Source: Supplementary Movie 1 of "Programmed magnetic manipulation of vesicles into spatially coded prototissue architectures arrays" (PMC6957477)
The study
The authors use magnets and a stainless steel mesh with patterned microwells to gather giant unilamellar vesicles (GUVs, cell-sized synthetic lipid vesicles) in a paramagnetic solution into tissue-like colonies. There are no living cells in this movie.

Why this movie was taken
To monitor one already assembled colony made of two GUV populations. Green GUVs (gGUVs) carry the lipid dye NBD PE; red GUVs (rGUVs) carry the lipid dye Texas Red DHPE. Both dyes label the vesicle membrane, and the vesicles were formed in 400 mM sucrose. Single panel, green and red merged, on a black background. The printed clock runs from 0 to 110 min; about 12 distinct images suggest one every 10 min (inferred). No scale bar is visible. The type of microscope, the outside solution and the magnet direction are not stated for this movie.

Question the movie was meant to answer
How do the individual vesicles and the colony as a whole behave over time after assembly?

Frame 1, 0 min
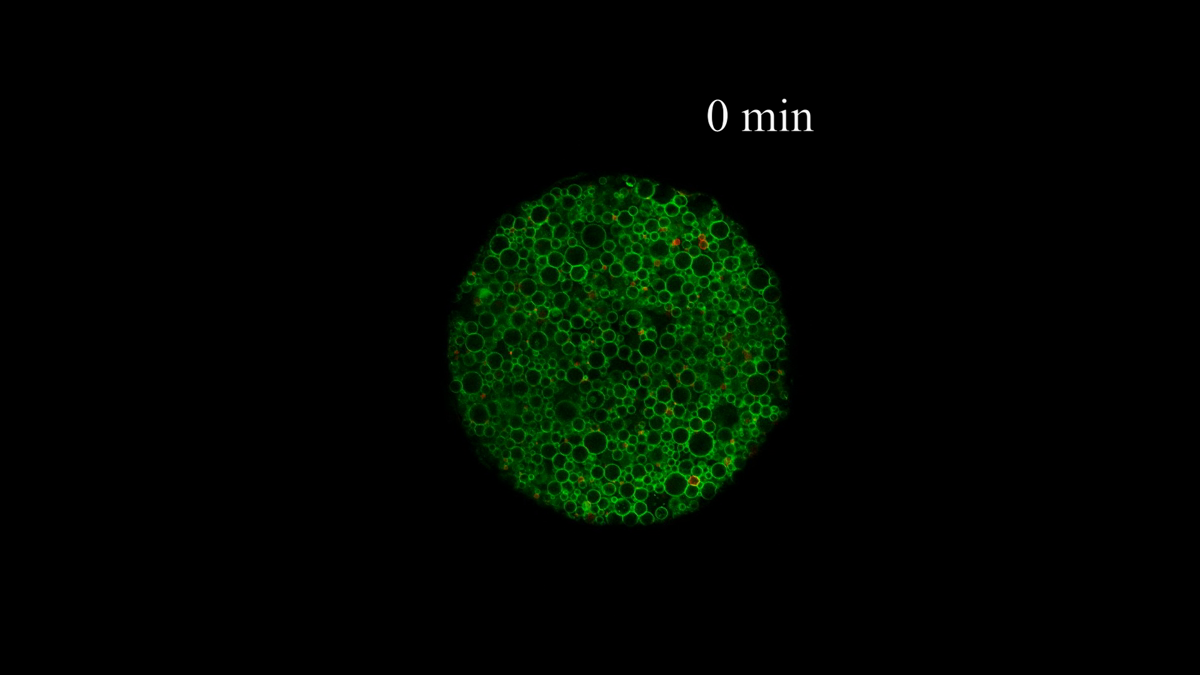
This colony is a prototissue without living cells: each "cell" is a lipid bilayer shell formed in sucrose, with no cytoskeleton, metabolism or adhesion proteins. Its behaviour must come from membrane mechanics, osmosis, vesicle contact and outside forces. In this method, GUVs are diamagnetic, so in a paramagnetic solution they move toward weak-field regions set by the magnetized mesh and gather there (PMC9021269). The movie asks what follows assembly: whether vesicles stay intact or deform, fuse or burst, and whether the colony holds, compacts or spreads.

At the start, the vesicles are already packed into a nearly circular colony with a clear boundary, probably inherited from the trap. NBD-labelled gGUVs dominate, and their closed membrane rings suggest that most are intact; lumens look dark because both dyes label only membrane. Sizes vary widely, and small vesicles fill spaces between large ones. The few Texas Red-labelled rGUVs are mostly small, single or in little clusters. Most vesicles remain round, so they probably press on each other only weakly, though some neighbours share flattened contacts and one rGUV near the margin is polygonal.

Several gGUVs show further membrane within their outlines, probably enclosed vesicles: a small ring in a large gGUV below the central gaps, faint membrane in a larger one between the gaps and the margin, a bright ring in a smaller gGUV near the margin, and bright specks in another at the margin. Hazy signal between rings suggests vesicles out of the focal plane; the central gaps may be solution-filled or out of focus.

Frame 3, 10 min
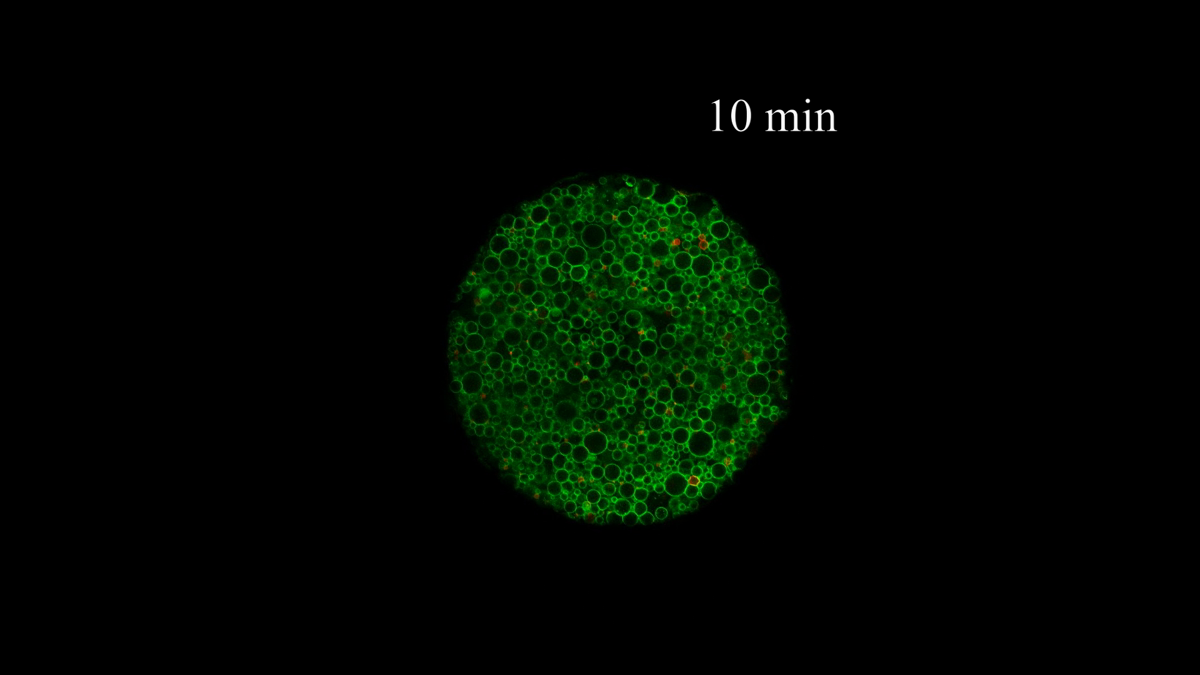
Over these first ten minutes the colony behaves like a jammed packing whose framework is fixed while its enclosed contents move. The gGUVs I can follow typically shift by about 1% of their diameter, and the outer boundary and central gaps hold. Free vesicles of this kind would be expected to wander by Brownian motion, so these are probably caged by neighbours, with gravity, membrane adhesion or a residual magnetic force perhaps helping. The frames cannot separate these.

Inside the large gGUV below the gaps, the small ring has moved from one side of the lumen to below its centre while the outer ring stays put. Bright specks in a gGUV at the margin and in a dark pocket nearby have also changed places. Fluid inside and between the vesicles therefore still lets small membranes move, and the arrest belongs to the packed vesicles, not to the medium.

Large gGUVs keep their diameters, with no clear bursting or fusion, which argues against a strong change in osmotic balance. The polygonal rGUV and the small Texas Red-labelled clusters stay distinct from their NBD-labelled neighbours, so contact has not produced obvious lipid mixing.

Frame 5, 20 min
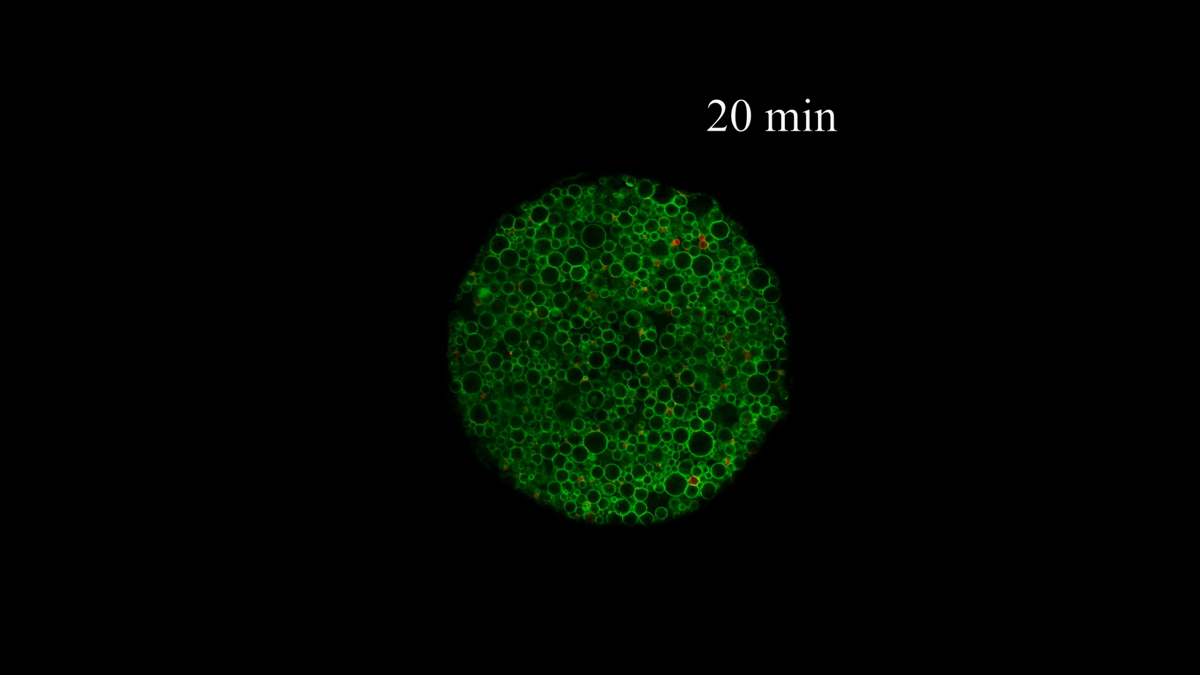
The colony's framework stays arrested through this second interval, so its packing seems to be near mechanical balance. The large gGUVs keep their sizes and neighbours, and the outer boundary and central gaps hold. The flattened contacts between neighbouring gGUVs have not visibly widened or rounded up, so pressing or adhesion at these junctions appears balanced by membrane tension and the pressure of the enclosed solution.

What moves is mostly inside vesicles. In the gGUV below the gaps, the extra membrane has come back to the middle of the lumen and looks larger, as an enclosed vesicle would if it drifted and changed height. In a smaller gGUV near the margin, a bright ring has left the wall and now lies near the centre. Beside the gaps, one small ring looks more speckled but keeps its place, while a three-cornered vesicle keeps its outline, so loose vesicles there are not obviously changing position. Bright specks seen earlier in the dark marginal pocket have nearly gone from view, probably by drifting out of the plane.

The touching rGUV pair stays two distinct vesicles, and its Texas Red signal has not visibly spread into adjacent gGUVs.

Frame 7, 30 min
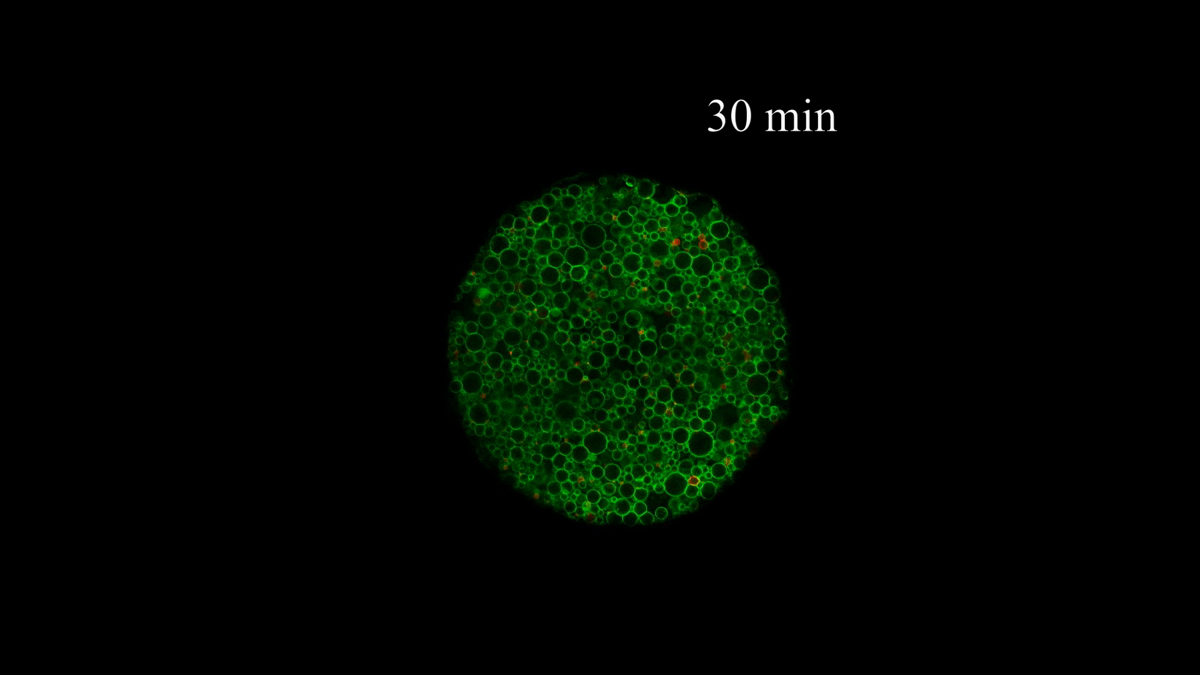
The colony's framework remains mechanically arrested at thirty minutes, while the clearest motion lies inside one vesicle. In the smaller gGUV near the margin, the enclosed bright ring has moved from the middle of the lumen to its wall, about 40% of the host's diameter, while the host and its neighbours have not moved. A vesicle outside would have to squeeze past fixed neighbours to do this, so enclosure is the simpler reading. The extra membrane in the gGUV below the gaps has also dropped back from the middle of its lumen. The three-cornered vesicle beside the gaps keeps its shape, and the small ring that looked speckled is a plain ring again in the same place, so nothing there has left or burst.

The polygonal rGUV keeps its corners, so its shape is a sustained response to crowding. It probably has spare membrane area and low tension, letting tenser, rounder gGUVs flatten its sides. NBD and Texas Red overlap along its rim, which closely apposed membranes could produce below optical resolution. The overlap alone cannot exclude local lipid exchange, but no spread into neighbouring membranes is visible.

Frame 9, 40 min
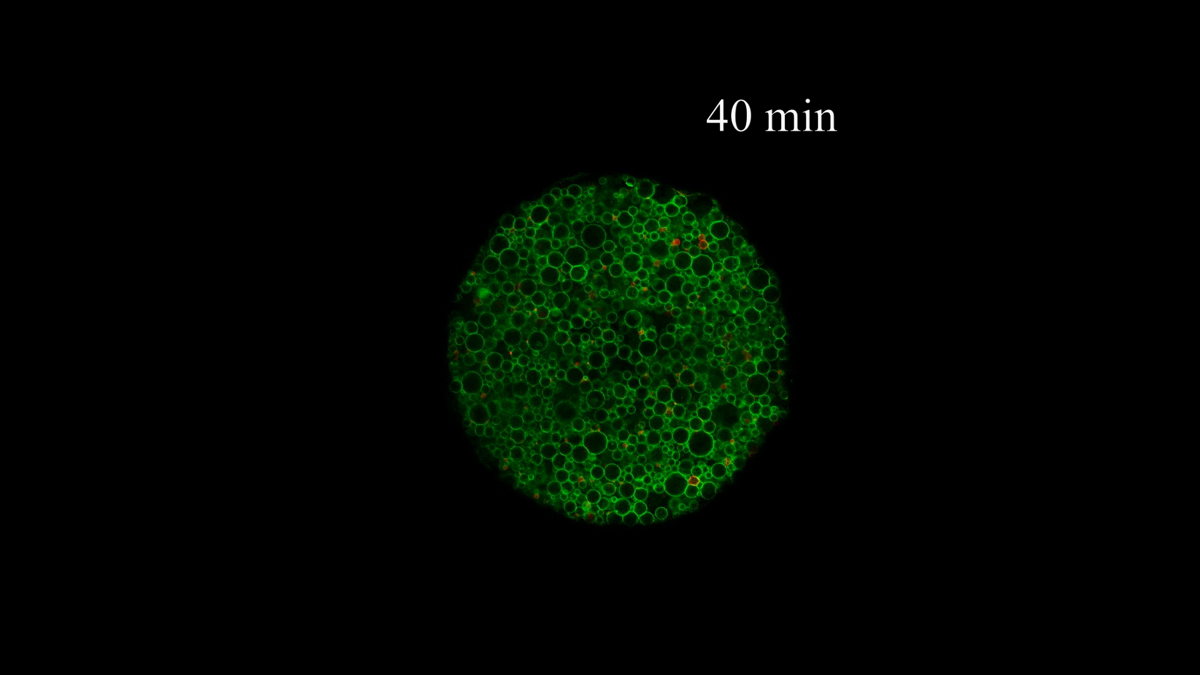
The colony's framework stays arrested through forty minutes: the large gGUVs keep their neighbours and cross-sections, and the central gaps neither close nor widen. A gGUV above the centre still has flattened faces where its neighbours press on it, so even some NBD-labelled vesicles are soft enough to hold a foam-like shape. Membranes look brighter at some of these junctions, as expected where two labelled bilayers lie together, and the unbroken contact lines give no sign that the pairs are fusing.

Enclosed membrane is again what moves. In the gGUV below the gaps it looks slightly shifted and less ring-like, and in the smaller gGUV near the margin the enclosed ring now looks like a bright filled patch, as a vesicle would when its cap rather than its equator lies in focus. Other gGUVs show the same kind of motion, including faint membrane in a larger one between the gaps and the margin, while their outer rings stay sharp. A focus change of the whole field would not single out these contents.

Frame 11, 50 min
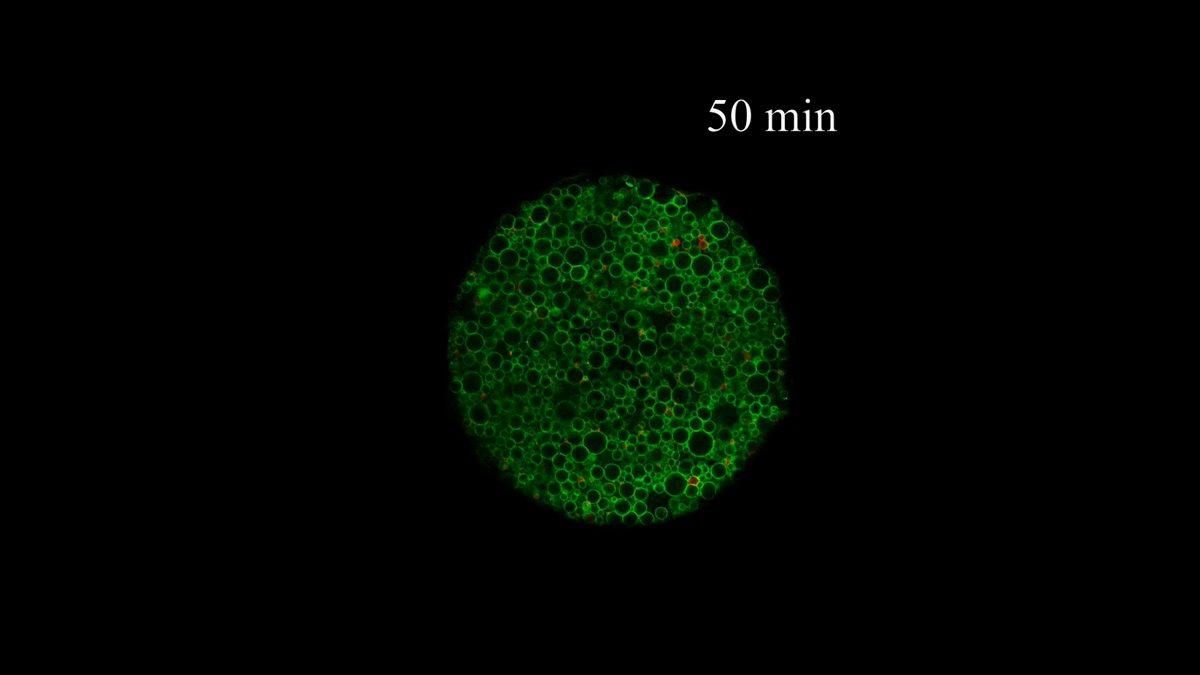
The colony holds its architecture through fifty minutes and, although it is packed like a foam, it does not coarsen like one. In a foam, gas passes from small bubbles to large ones. Here the large gGUVs have not grown, and the small vesicles between them persist. This fits what is known of lipid bilayers: sugars cross an intact membrane far more slowly than water (PMC4197780) and phospholipids barely dissolve in water, so each vesicle largely keeps its own contents and membrane.

The small gGUVs beside the central gaps have not measurably moved apart, so even there the packing is tight or sticky enough to hold them. Motion is again inside vesicles. In the large gGUV between the gaps and the margin, a small enclosed ring has drifted from near the centre toward one side. In a faint gGUV at the margin, a bright speck has crossed a good part of the outline. Enclosed vesicles and lipid particles touch only their host and the fluid around them, so thermal motion can still carry them while their crowded hosts cannot pass one another. The touching rGUV pair remains distinct.

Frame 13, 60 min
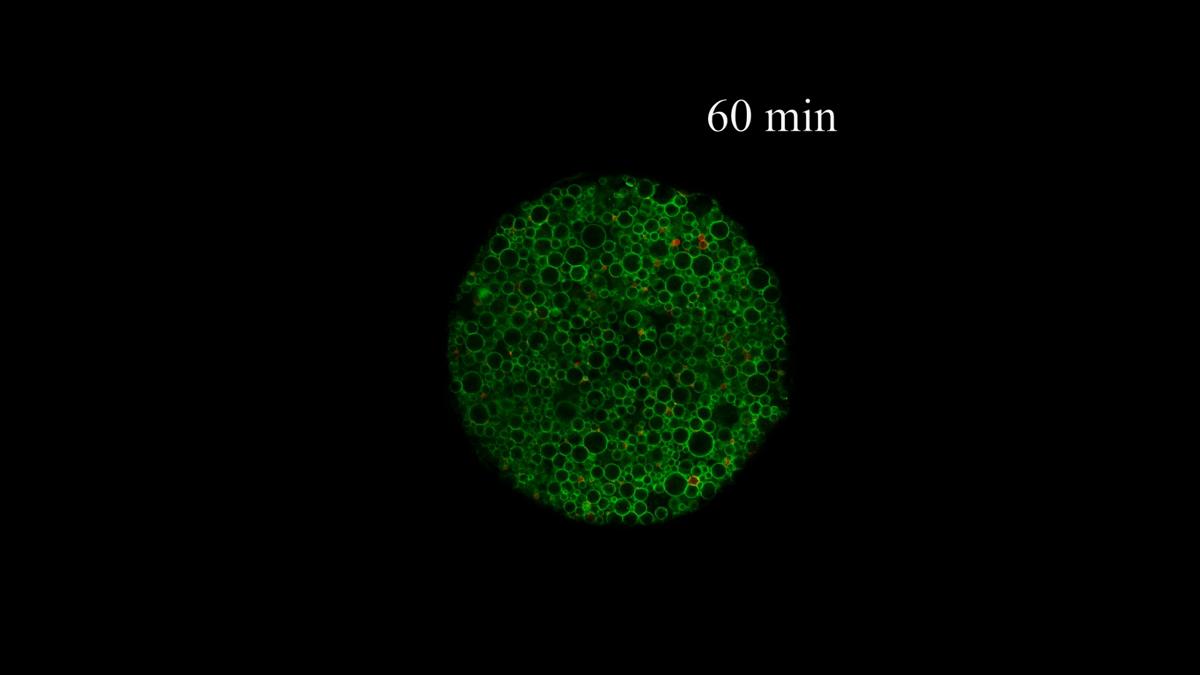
The colony stays locked in place through the first hour. The large gGUVs keep their diameters to within a few per cent, and the gGUVs below the gaps, including the faceted ones, are the same vesicles in the same places as ten minutes ago, so there is no sign of arrival, fusion or loss.

The framework is not perfectly frozen, however. Some gGUVs bordering the central gaps have crept by a few per cent of their diameter since the start, more than most vesicles farther away. Vesicles on the edge of a gap lack a neighbour on one side, so they are probably less firmly caged and can settle slowly. The creep is too small to change any contact.

Inside vesicles the motion is much larger. The membrane inside the large gGUV below the gaps is again partly ring-like within that outline, and the enclosed ring in the larger gGUV between the gaps and the margin has drifted close to the wall. The specks in the gGUV at the margin have changed places again. The touching rGUV pair and the polygonal rGUV remain distinct.

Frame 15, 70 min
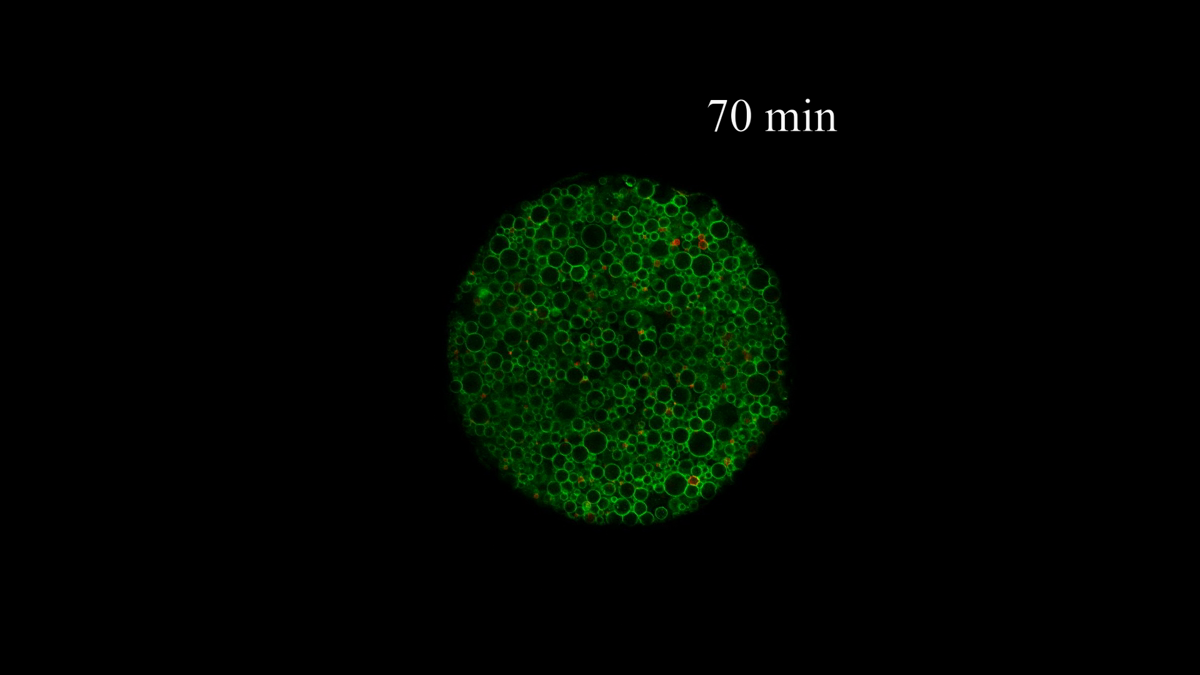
The colony remains arrested at seventy minutes: the large gGUVs keep their neighbours and diameters, the central gaps stay open and the boundary has not spread. The membrane inside the large gGUV below the gaps has blurred into two lobes after looking more ring-like at sixty minutes. That back-and-forth fits an enclosed vesicle, or more than one, drifting within the lumen and through the focal plane, and argues against progressive breakdown.

The same is seen in other hosts. In the gGUV at the margin that carries bright specks, a speck now stands close to the wall where the lumen was darker, and in a small gGUV pressed against one of the largest, a faint enclosed patch has moved from one end of the lumen to the other. Neither host has moved. Because these contents move independently in different vesicles, local thermal motion explains them better than a shift of the whole sample.

The polygonal rGUV keeps its corners and Texas Red signal, so sustained squeezing has not visibly ruptured it or fused it with its gGUV neighbours.

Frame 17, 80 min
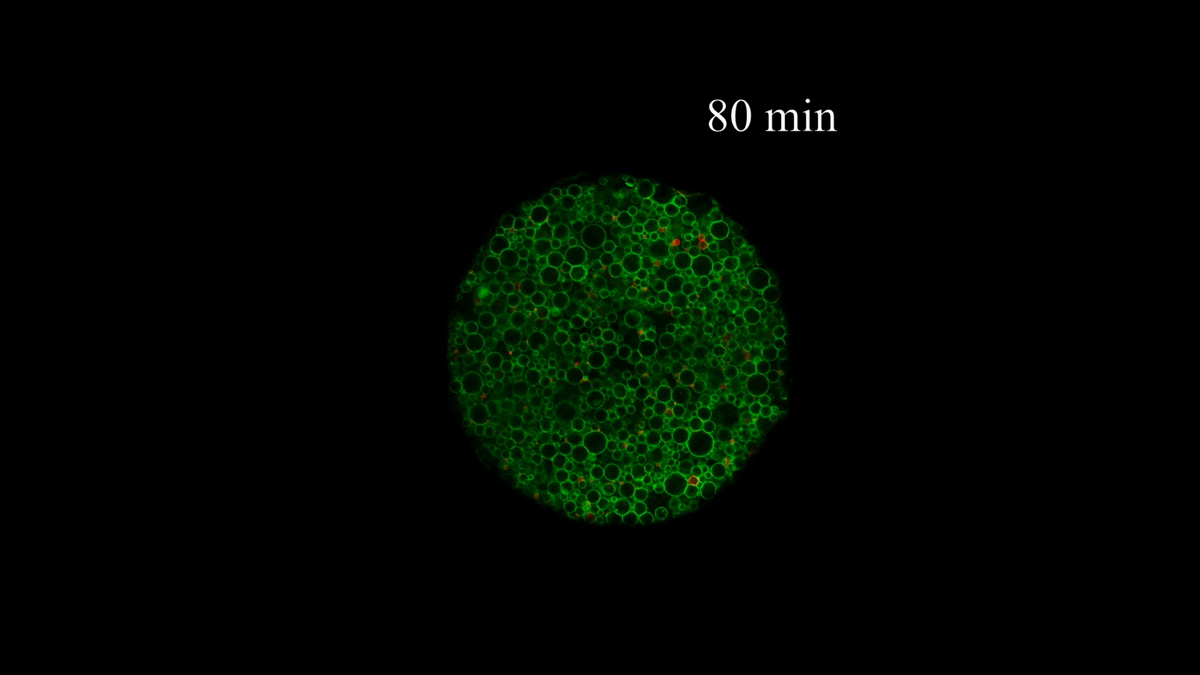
The colony's load-bearing framework stays arrested through eighty minutes: the large gGUVs keep their neighbours and diameters, and the boundary and central gaps persist. The compact NBD-rich patch in the crevice beneath two touching large gGUVs has been there since the start at nearly the same brightness, so it is part of the packing rather than a new arrival. It probably holds more membrane than a single shell, such as a multilamellar or folded vesicle, wedged between its neighbours; a membrane cap just in focus would look similar.

A filled patch within a gGUV left of the central gaps has also been present throughout, but it has brightened gradually relative to the rest of the colony. A cap of membrane coming slowly closer to focus would do this, which fits the slow settling of vesicles around the gaps.

Faster motion is still confined to contents. In the gGUV below the gaps the enclosed membrane lies to one side of the lumen, and the enclosed ring in the larger gGUV between the gaps and the margin stays close to the wall. The polygonal rGUV and the touching rGUV pair remain distinct, so there is still no visible fusion or widespread lipid mixing.

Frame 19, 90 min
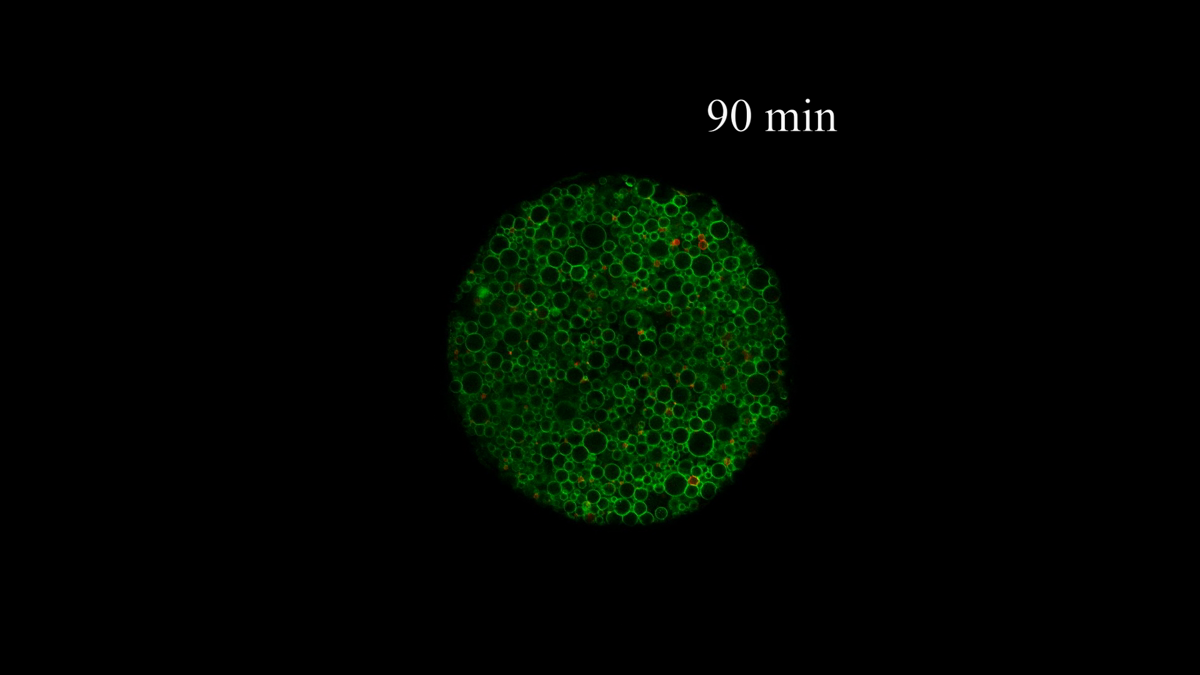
The colony remains arrested at ninety minutes, with fast motion limited to enclosed or very small membranes. In living tissues, cells can trade neighbours by contracting their cytoskeletons and remodelling adhesions. These vesicles have no such motors, and thermal jostling appears too weak to push the large gGUVs past one another. They keep their diameters and contacts, and the central gaps and outer boundary persist.

Inside the large gGUV below the gaps, the extra membrane again looks like a hazy patch, still within the outline, consistent with an enclosed vesicle wandering in the lumen. In the smaller gGUV near the margin, the bright enclosed ring has crossed toward the other side of the lumen, and the brightest speck in the speckled gGUV now lies at its opposite wall. The thermal energy that moves these contents also acts on their hosts, so what holds the hosts must be their neighbours, adhesion or an outside force.

The faceted gGUV above the centre and the polygonal rGUV keep their corners, so crowding still holds these softer vesicles out of round without visible rupture.

